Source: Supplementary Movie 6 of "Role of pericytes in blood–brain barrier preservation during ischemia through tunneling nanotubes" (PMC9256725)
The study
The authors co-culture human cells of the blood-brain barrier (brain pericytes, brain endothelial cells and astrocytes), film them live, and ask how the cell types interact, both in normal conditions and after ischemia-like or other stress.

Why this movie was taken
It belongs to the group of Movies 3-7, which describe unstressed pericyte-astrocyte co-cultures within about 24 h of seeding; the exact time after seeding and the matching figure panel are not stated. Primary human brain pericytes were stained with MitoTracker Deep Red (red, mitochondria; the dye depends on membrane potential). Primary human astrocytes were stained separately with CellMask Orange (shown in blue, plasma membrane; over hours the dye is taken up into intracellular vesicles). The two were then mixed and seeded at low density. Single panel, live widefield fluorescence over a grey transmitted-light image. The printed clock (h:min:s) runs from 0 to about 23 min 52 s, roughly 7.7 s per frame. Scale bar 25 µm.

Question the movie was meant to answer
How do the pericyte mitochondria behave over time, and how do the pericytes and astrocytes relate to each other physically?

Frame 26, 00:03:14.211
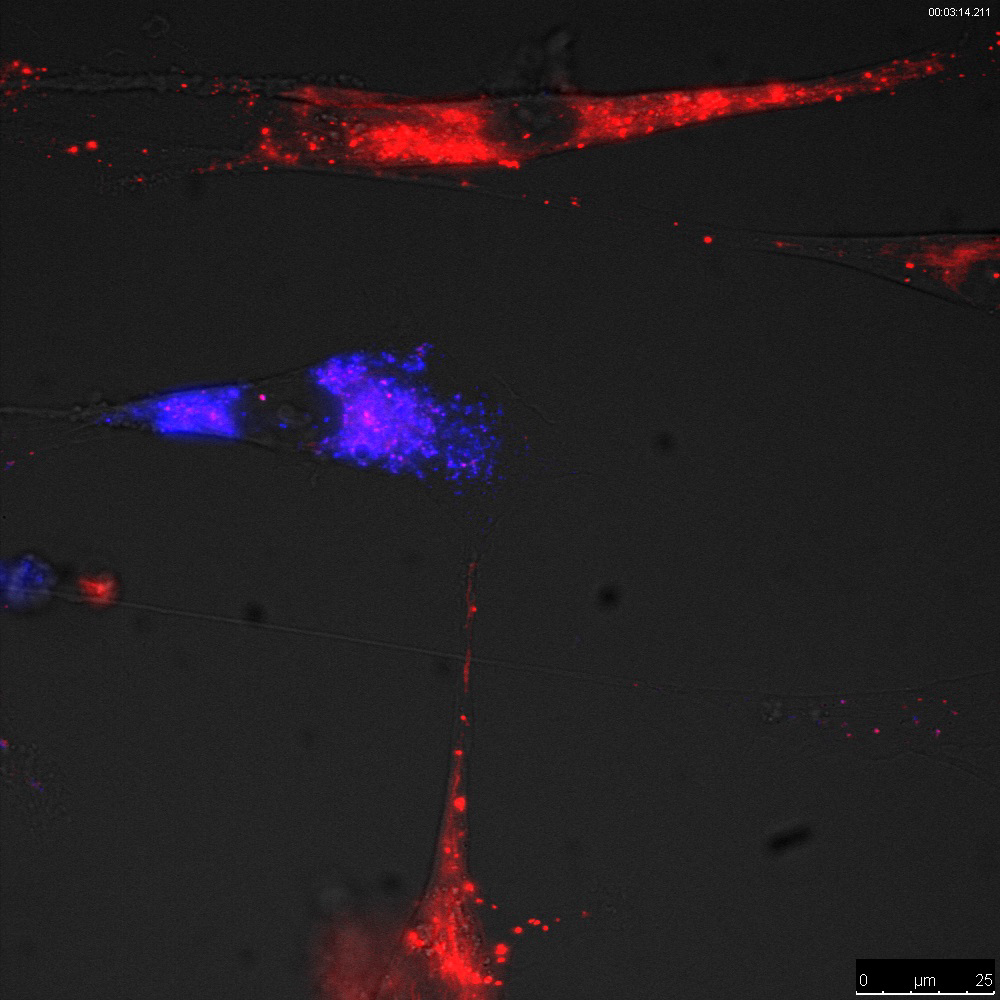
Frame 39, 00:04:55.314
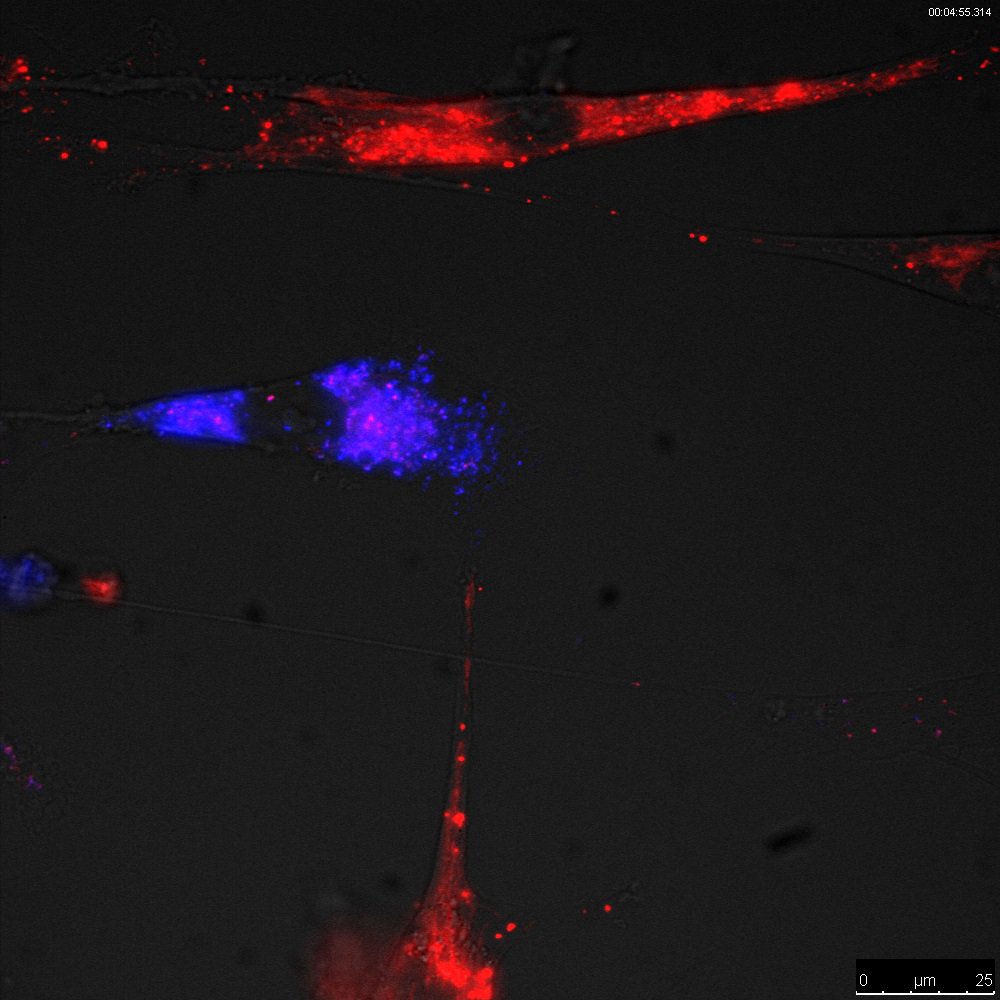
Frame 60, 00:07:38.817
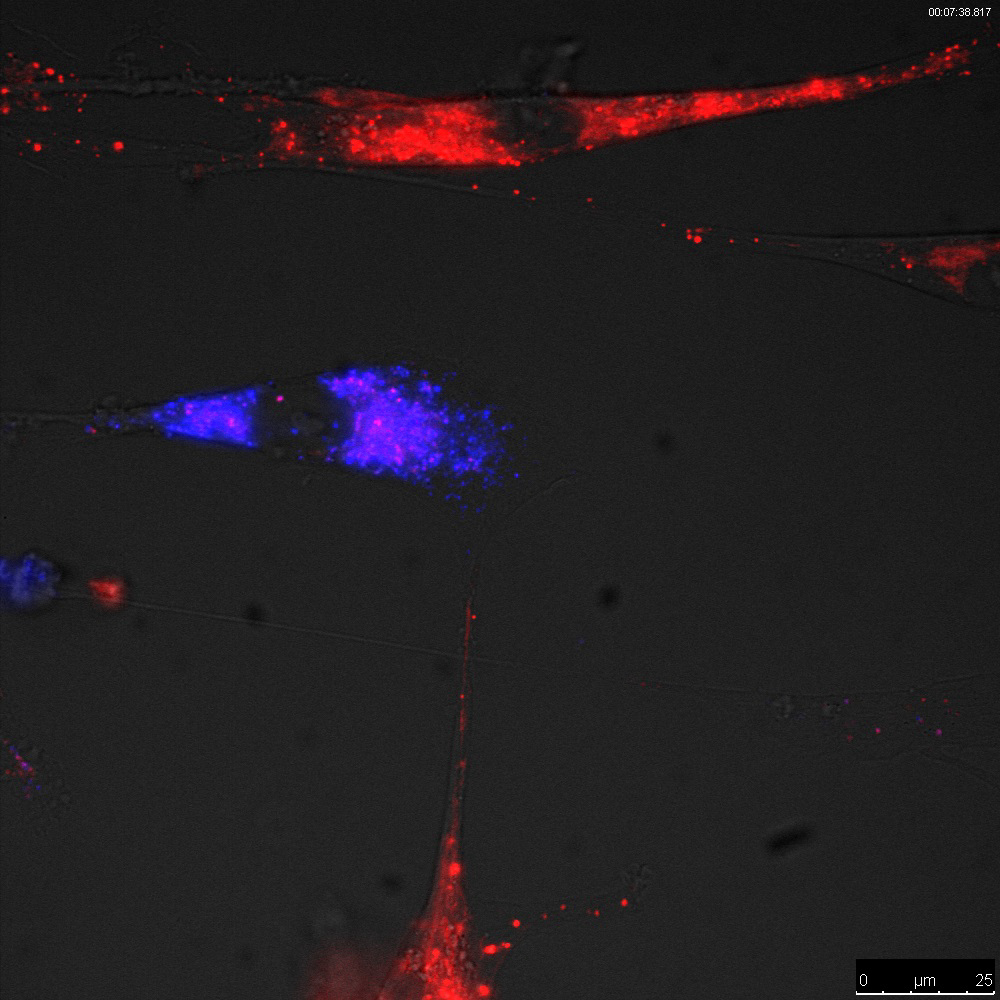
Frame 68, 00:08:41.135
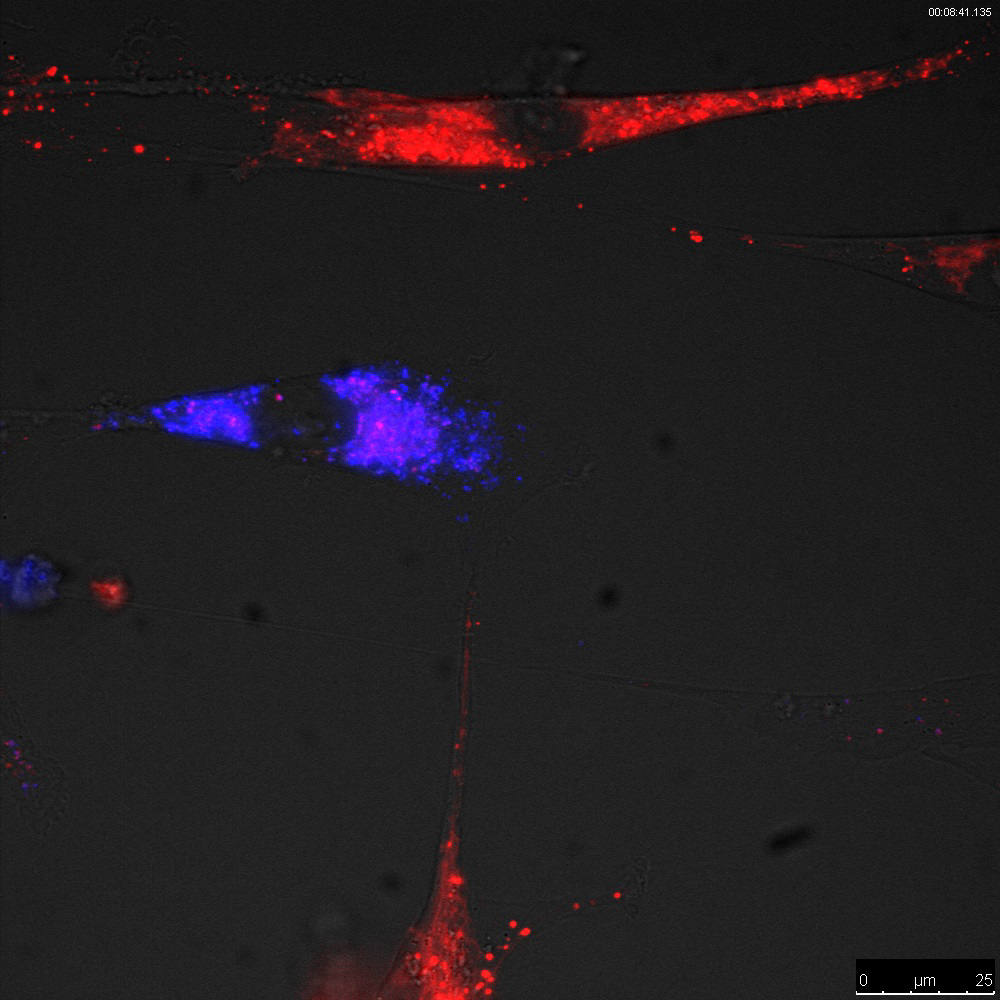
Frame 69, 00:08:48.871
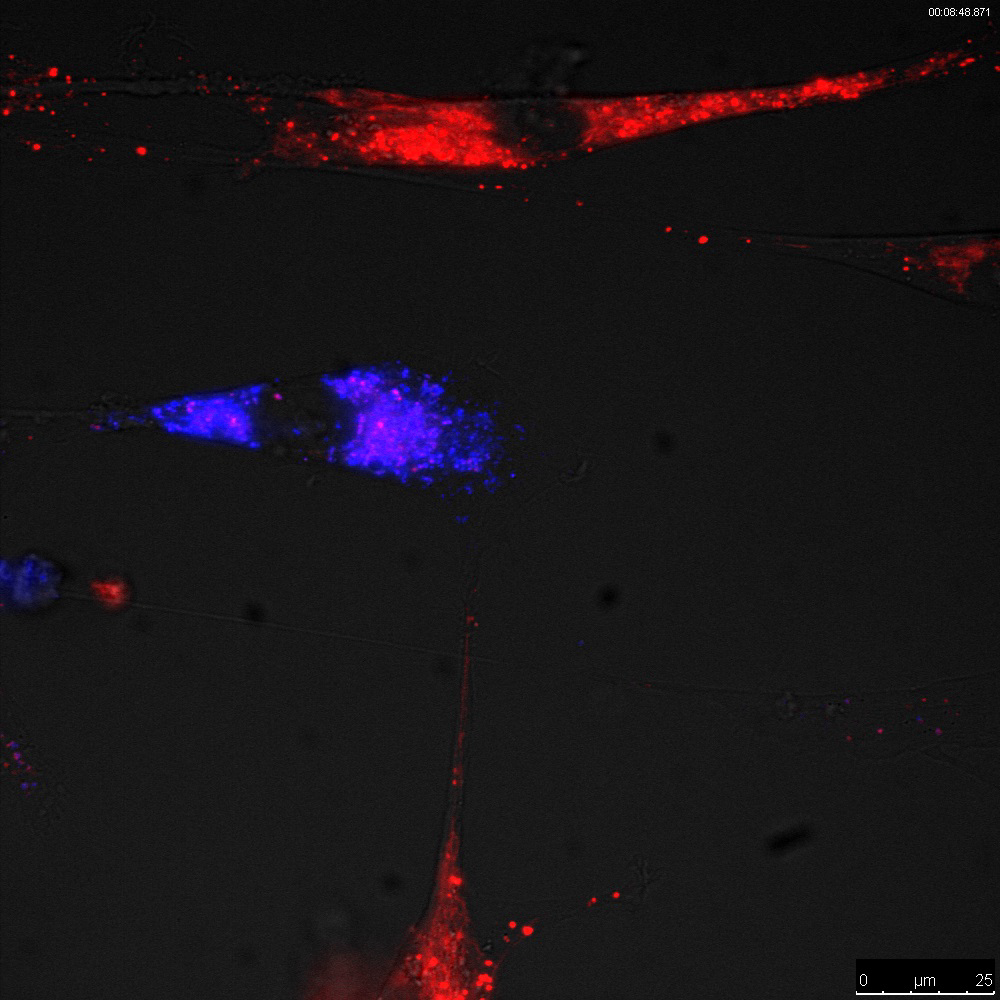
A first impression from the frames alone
MitoTracker cargo reaches the astrocyte's vesicle-rich tail, and a packet with both labels later leaves along the same thin process. Seen: a MitoTracker-only punctum advances toward the tail (about 03:10-05:45) and lies against CellMask vesicles. MitoTracker-only puncta then shuttle out and back. From about 13:20 a packet carrying both labels moves outward and splits near other labelled puncta at the edge of view. Inference: mitochondria arrive, associate with endocytosed membrane and are exported, which would be two-way organelle exchange at the rear of the cell rather than at the obvious front contact. Equally possible, the process belongs to the astrocyte and the dye leaked into its own mitochondria or endolysosomes.

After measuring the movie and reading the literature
Labelled granules shuttle in an astrocyte's retracting tail
Behind one crawling astrocyte, a speck of mitochondrial dye moved up to the tail and one mixed cluster of dye specks and membrane vesicles later moved away, but nothing shows that this traffic crosses between two cells.

What cannot be tested comes first: the far end of the fibres is out of view, the red dye is not a genetic tag, and there is no 3D, so transfer in either direction is not shown. All that follows is one tail of one astrocyte.

The astrocyte crawls right and its tail shortens by about 15 µm. A fan of fine fibres runs from the tail to the left edge. A MitoTracker punctum with little CellMask advances about 12-13 µm towards the tail and lies against CellMask granules at frames 51-64; its path has two gaps, and the linker does not join the pieces. Blue at that spot rises until it equals red, and red reaches the blue-filled neck at frames 80-104. From frame 104 one cluster with both labels leaves, 7.7 µm in 162 s and 12.4 µm by frame 160. Its red and blue parts travel together more than chance (step correlation 0.60; shuffle 95% 0.30), yet overlap varies from -0.16 to 0.93, so it is a loose group and not one organelle. Debris is still and pericyte mitochondria carry no blue, so the movements are real.

The story is weaker than the pixels. Mixed clusters sat at the left edge before the arrival (17 of 17 red spots at frames 26-45). Red and blue tracks go both ways in the fan. Against my own reading, edge red spots were not dual when the packet left (0 of 19), and no dual spot moved 3 µm or more in any of three independent fields, while the same detector found the packet here. One red punctum shuttled beside blue granules in Movie 5.

The most economical account is ordinary two-way traffic of organelles in a trailing branch of this astrocyte, or of a neighbour with both dyes (about 65%). The astrocyte body already has MitoTracker signal, and a cell at the lower left mixes both labels.

Movie 7 is an enlarged crop of this tail, so the authors show the event; their text describes only pericyte-to-astrocyte transport and Fig. 1 does not include it. Their dye control tests medium only, and later work reports MitoTracker passing without mitochondria. Two-way transfer with astrocytes is known with genetic tags. What is left as new is one outward mixed cluster of unknown owner; export of pericyte mitochondria stays at about 10%. A wider field and genetic tags would settle it.

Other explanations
1. Two-way exchange between cells at the rear. For: arrival, rising blue, red in the neck, then outward co-travel. Against: no second cell or membrane boundary seen; mixed clusters existed beforehand; continuity between arriving and departing red not shown; 0 of 3 other fields. About 15% (its full form, with pericyte origin and export to a cell, 10%).
2. Cargo in a neighbour's process overlapping the tail, never inside the astrocyte. For: blue-bearing bodies come in from the left at frames 117-187 (x 7 to 27 px). Against: fibres look continuous with the tail. About 10%.
3. Shedding on retraction fibres or migrasome-like release. For: tail shortens about 15 µm. Against: cargo moves both ways and is not a fixed deposit. About 7%.
4. Artefact (drift, bleed-through, compression). Against: checks, and the same event in the differently rendered Movie 7. About 3%; fine overlap may still be affected by channel timing.
Separately, MitoTracker can pass between cells without mitochondria, so red does not prove pericyte origin.

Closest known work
Nearest opened: PMC13578765 (passages): two-way mitochondrial transfer between glioblastoma cells and astrocytes with genetic tags; received mitochondria overlap lysosomes in astrocytes. Same idea; differs in proven ownership and cell types. Left as new here: only one mixed MitoTracker-CellMask cluster moving outward in an astrocyte's trailing fan, owner unknown.
PMC9256725 (source, opened): same event in Movie 7, one-way transfer claimed.
PMC6636397 (passages opened): tagged mitochondria pass between human astrocytes and from neuronal cells to astrocytes; LAMP1-negative.
PMC10917768 (passages opened): MitoTracker Red passes between touching cells without mitochondria.
PMC13030966 (passages opened): MitoTracker, including Deep Red, passes from astrocytes to neurons without tagged mitochondria.
PMC10195781, PMC12651897 (listing only): neuron-microglia two-way transfer; astrocyte retraction fibres and migrasomes.

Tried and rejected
MitoTracker bleed-through into blue: rejected. Drift: rejected. Movie 7 as replicate: rejected, same field. Chance passing of separate red and blue bodies in the packet: rejected, steps correlate 0.60 against a shuffle 95% of 0.30. Packet as one dual-label organelle: not supported. Dual label made only after arrival: rejected, earlier edge clusters. Continuous automatic track of the arriving punctum: failed, broken at the gaps. Rising body red as evidence of net transfer: it falls 37 to 24, but pericyte red also falls about 27%, so uninformative. Grey-level test for a sheet between fibres: inconclusive. A check returned nothing and was rerun as a check.

